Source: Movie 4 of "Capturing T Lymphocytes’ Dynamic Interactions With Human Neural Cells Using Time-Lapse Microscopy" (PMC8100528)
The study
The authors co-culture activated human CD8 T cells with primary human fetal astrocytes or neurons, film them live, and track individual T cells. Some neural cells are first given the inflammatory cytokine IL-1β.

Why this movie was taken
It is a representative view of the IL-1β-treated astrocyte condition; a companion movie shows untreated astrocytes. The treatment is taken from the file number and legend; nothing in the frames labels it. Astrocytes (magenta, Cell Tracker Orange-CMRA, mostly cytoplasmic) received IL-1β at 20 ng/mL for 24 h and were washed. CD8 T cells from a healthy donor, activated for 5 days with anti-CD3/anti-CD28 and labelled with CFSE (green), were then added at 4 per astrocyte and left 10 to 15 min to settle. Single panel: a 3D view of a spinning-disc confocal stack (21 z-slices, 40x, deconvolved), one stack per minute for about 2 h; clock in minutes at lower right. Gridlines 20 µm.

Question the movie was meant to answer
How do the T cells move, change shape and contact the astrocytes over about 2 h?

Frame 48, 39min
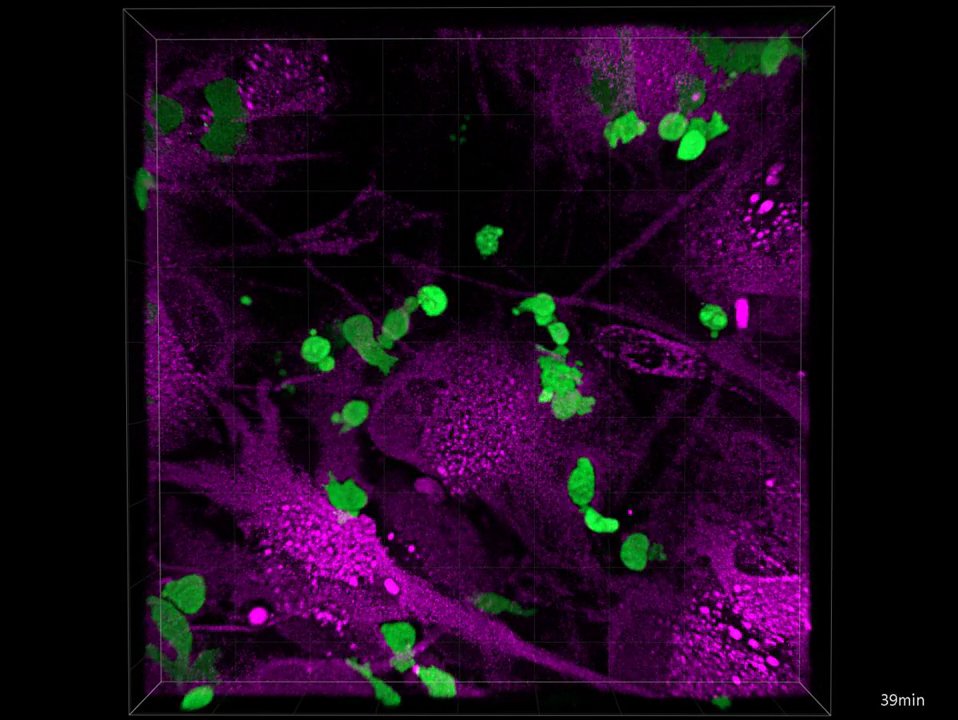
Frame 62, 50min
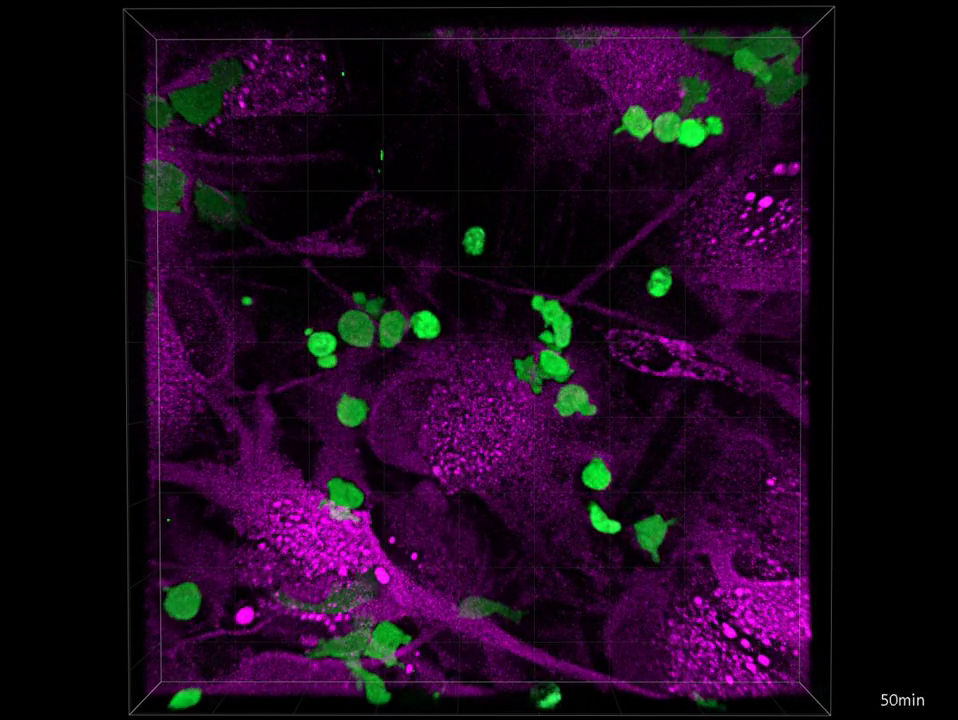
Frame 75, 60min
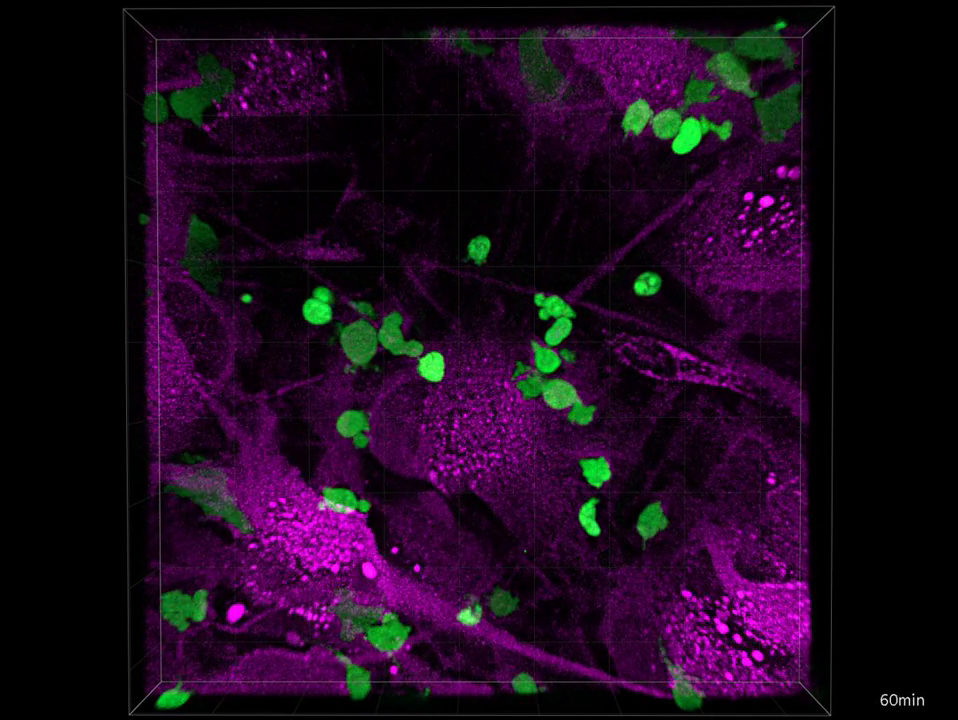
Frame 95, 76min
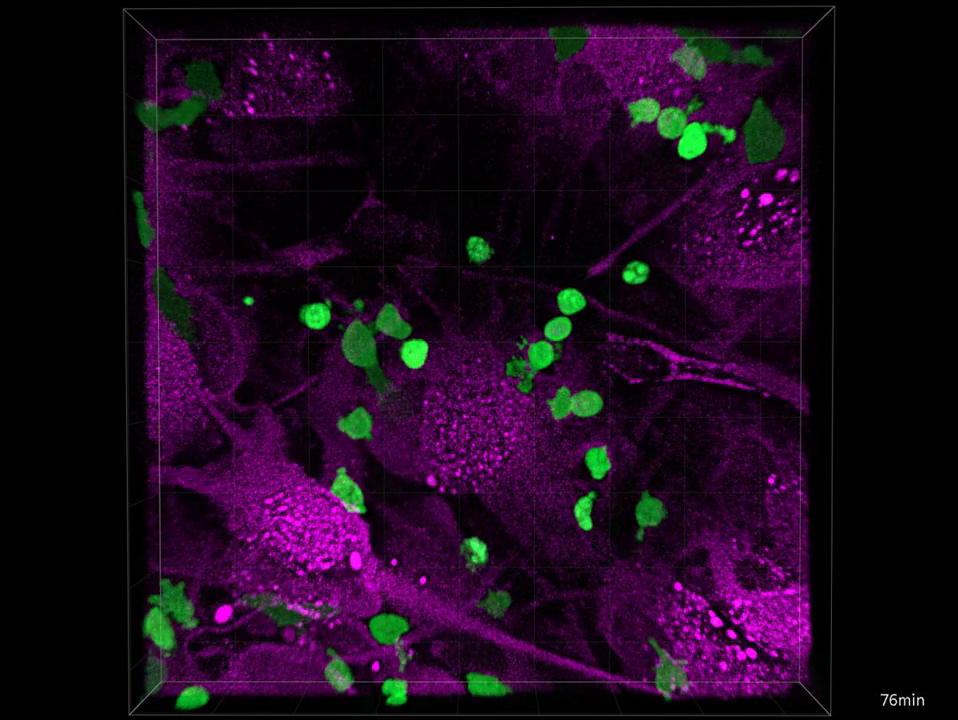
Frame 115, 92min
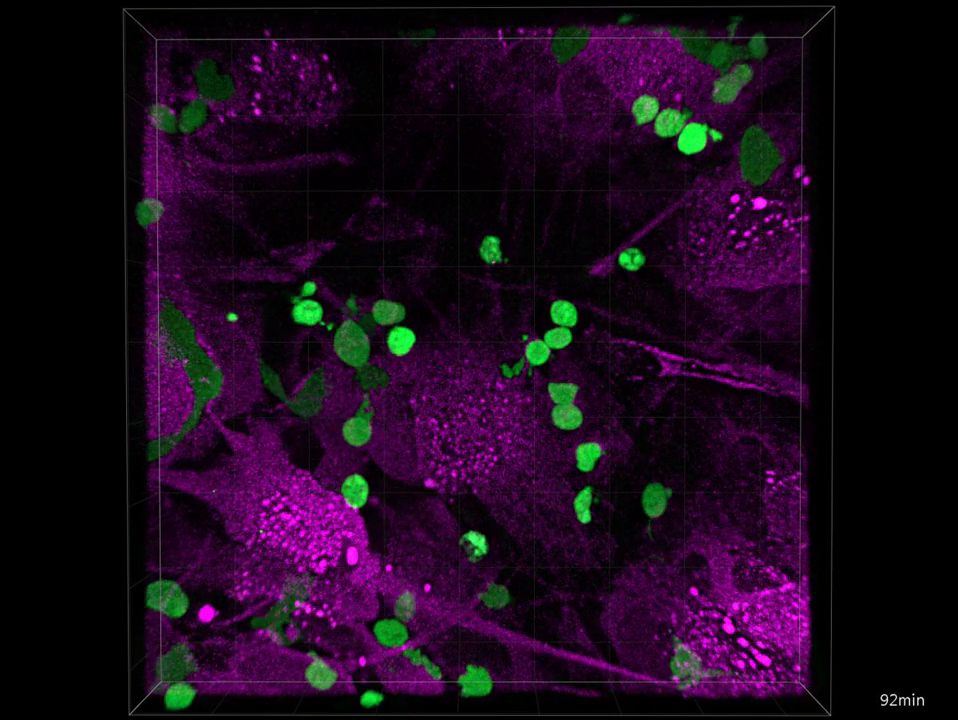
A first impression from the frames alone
Long-resident T cells round up and stall while late newcomers stay ragged and fast, as a cumulative light-dose effect would predict. The frames show many cells near the central astrocyte ragged or elongated in the first 30 min, then smooth, round and nearly stationary from about 70 min. The fast cells of 93-104 and 115-122 min first appear near a field edge or outer astrocyte margin and are ragged. Inference: arrest may follow time spent under illumination rather than, or in addition to, adhesion to the astrocyte. Alternatives are true contact-induced stopping, or survivor bias because motile cells leave the field. One round cell became ragged again at 120-122 min, so arrest is not always permanent. This matters because arrest could be misread as an IL-1β or contact effect.

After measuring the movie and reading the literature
T cells on astrocytes slow, then round up
In two films, T cells that stayed on astrocytes slowed down and became rounder over two hours (shape: 33 of 35 tracks, speed: 30 of 35), but without an unlit field nobody can say whether the lamp, settling, or ageing of the dish did it.

The claim was that T cells long in view round up and stall while late arrivals stay ragged and fast, as accumulating light damage would predict. The deciding test, an unlit field at 2 h, is not available, so the cause stays untested.

The resident change is real. In this movie 15 of 16 long tracks became rounder and 15 of 16 slower; in untreated astrocytes 18 of 19 and 15 of 19. IL-1beta is thus not required, with one movie per condition. Not all cells end round: 8 of 16 do here and 3 of 16 remain clearly irregular. On neurons cells slow (21 of 27 and 18 of 24), but rounding is not significant (16 of 27 and 15 of 24). Many of those cells were round from the outset, so there was little room.

Slowing tends to come before rounding: 87% of the median slowing and 41% of the median rounding were done by 30-45 min. The support is 0.94 and 0.93 in the two astrocyte movies, suggestive and no more. In untreated astrocytes only 9 of 19 tracks had arrested by 30 min.

The late-cell contrast also holds in part. After 100 min late-starting tracks were faster than original ones here (0.53 vs 0.24 um/min) and in untreated astrocytes (0.52 vs 0.24), and more irregular here only. Yet 34 of 53 late tracks here began away from any edge, so most cannot be called newcomers. One cell followed by eye did cross the field at about 13 um/min from 93 min. The supposed return to raggedness at 120-122 min is budding on a stationary cell.

Light remains possible. Speed falls with track age more than with clock time, and at equal track age late and original tracks do not differ significantly. Time since attachment predicts the same. Residence bias adds to it: the paper's Fig. 4C shows that scanning cells stay in view far less than poking cells. Against light, roundness followed clock rather than age once brightness was included, and 14 of 34 old tracks were still irregular.

My reading is settling plus residence bias for arrest and contrast (about 60%), with rounding unexplained and light a material contributor at about one in four. The paper reports switching and little phototoxicity but plots no time course in any main or supplementary figure. The nearest opened light study, in PC3 cells, found motility tracks intensity rather than total dose. What is left as new is a counted drift within the same cells.

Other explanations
(a) Light dose contributing materially to slowing or rounding: about 25%. For: two lasers, 21 slices, every minute; log net speed in main falls with track age (-0.58 per h, -0.75 to -0.42) and not clearly with clock (-0.10, -0.31 to 0.10), and age likewise in untreated (-0.34, -0.53 to -0.16); late tracks are faster than originals at the same clock in 2 of 2 movies; at equal track age late and original tracks do not differ significantly in speed or shape (8 of 8 comparisons p>0.05), as a dose account requires; budding/fragmented cells late in the untreated movie. Against: the same rule fits time since arrival or attachment equally well; rounding is not significant in either neuron movie under the same 488 nm regime, though many cells there start round and leave little room (11 of 27 and 11 of 24); with brightness and edge distance included, roundness in main follows clock (0.06 per h, 0.02 to 0.10) and not age (0.03, -0.02 to 0.08); 14 of 34 old tracks are still non-round. Within one track age and clock are collinear, and fast cells get short ages by exit and track breaks, so the proposed regression is not decisive. Cells just outside the camera field may also be lit (inference).
(b) Decline of the whole dish over 2 h without light: about 10%; inseparable from (a) here.
(c) Different depth or dye level of late cells: dim tracks are less round (rho 0.50, p=0.002 main; 0.42, p=0.013 untreated; n=34 each); one dim cell has an astrocyte process drawn across it. Depth test indecisive. About 5% as sole cause; a possible contributor.
(d) IL-1beta as the necessary cause: not supported, since untreated astrocytes show the same resident change; only one movie per condition.

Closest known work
Nearest: PMC8100528 (source, opened in passages, all figures viewed): same movies, arrested and round classes, switching within 2 h, track duration by class; left as new: direction and timing of change in same-cell tracks and the late-vs-original contrast. PMC10513376 (opened, passages): same assay, tracks cut into short pieces because behaviour changes in 2 h; lists 'Time Since Track Start' among features of its 3-class model, so a link of behaviour to track age is partly anticipated; it does not, in the passages read, ask about light. PMC8718804 (opened, passages): blue light changes PC3 motility, biphasic and by intensity rather than total dose, over 24 h; different cell, and it argues against a simple cumulative-dose rule. Abstract only: PMC12738901, PMC11567556 (light damage in other cells), PMC5775504 (T-cell kinapse/synapse).

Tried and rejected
My own earlier claims, withdrawn after recounting: rounding in all four movies (not significant in the neuron movies; the 'ragged at start' neuron subset in a check was chosen on the starting value, so regression to the mean can produce it); late tracks rounding faster than originals at equal age (no significant difference); late contrast 'only modest' or absent in the untreated movie (per-track test finds it for speed). Also rejected: age/clock regression as a dose test; brightness as a dosimeter; red-channel depth test; first segmentation, which missed dim cells (replaced in 16); frames 148-151 as re-polarisation.

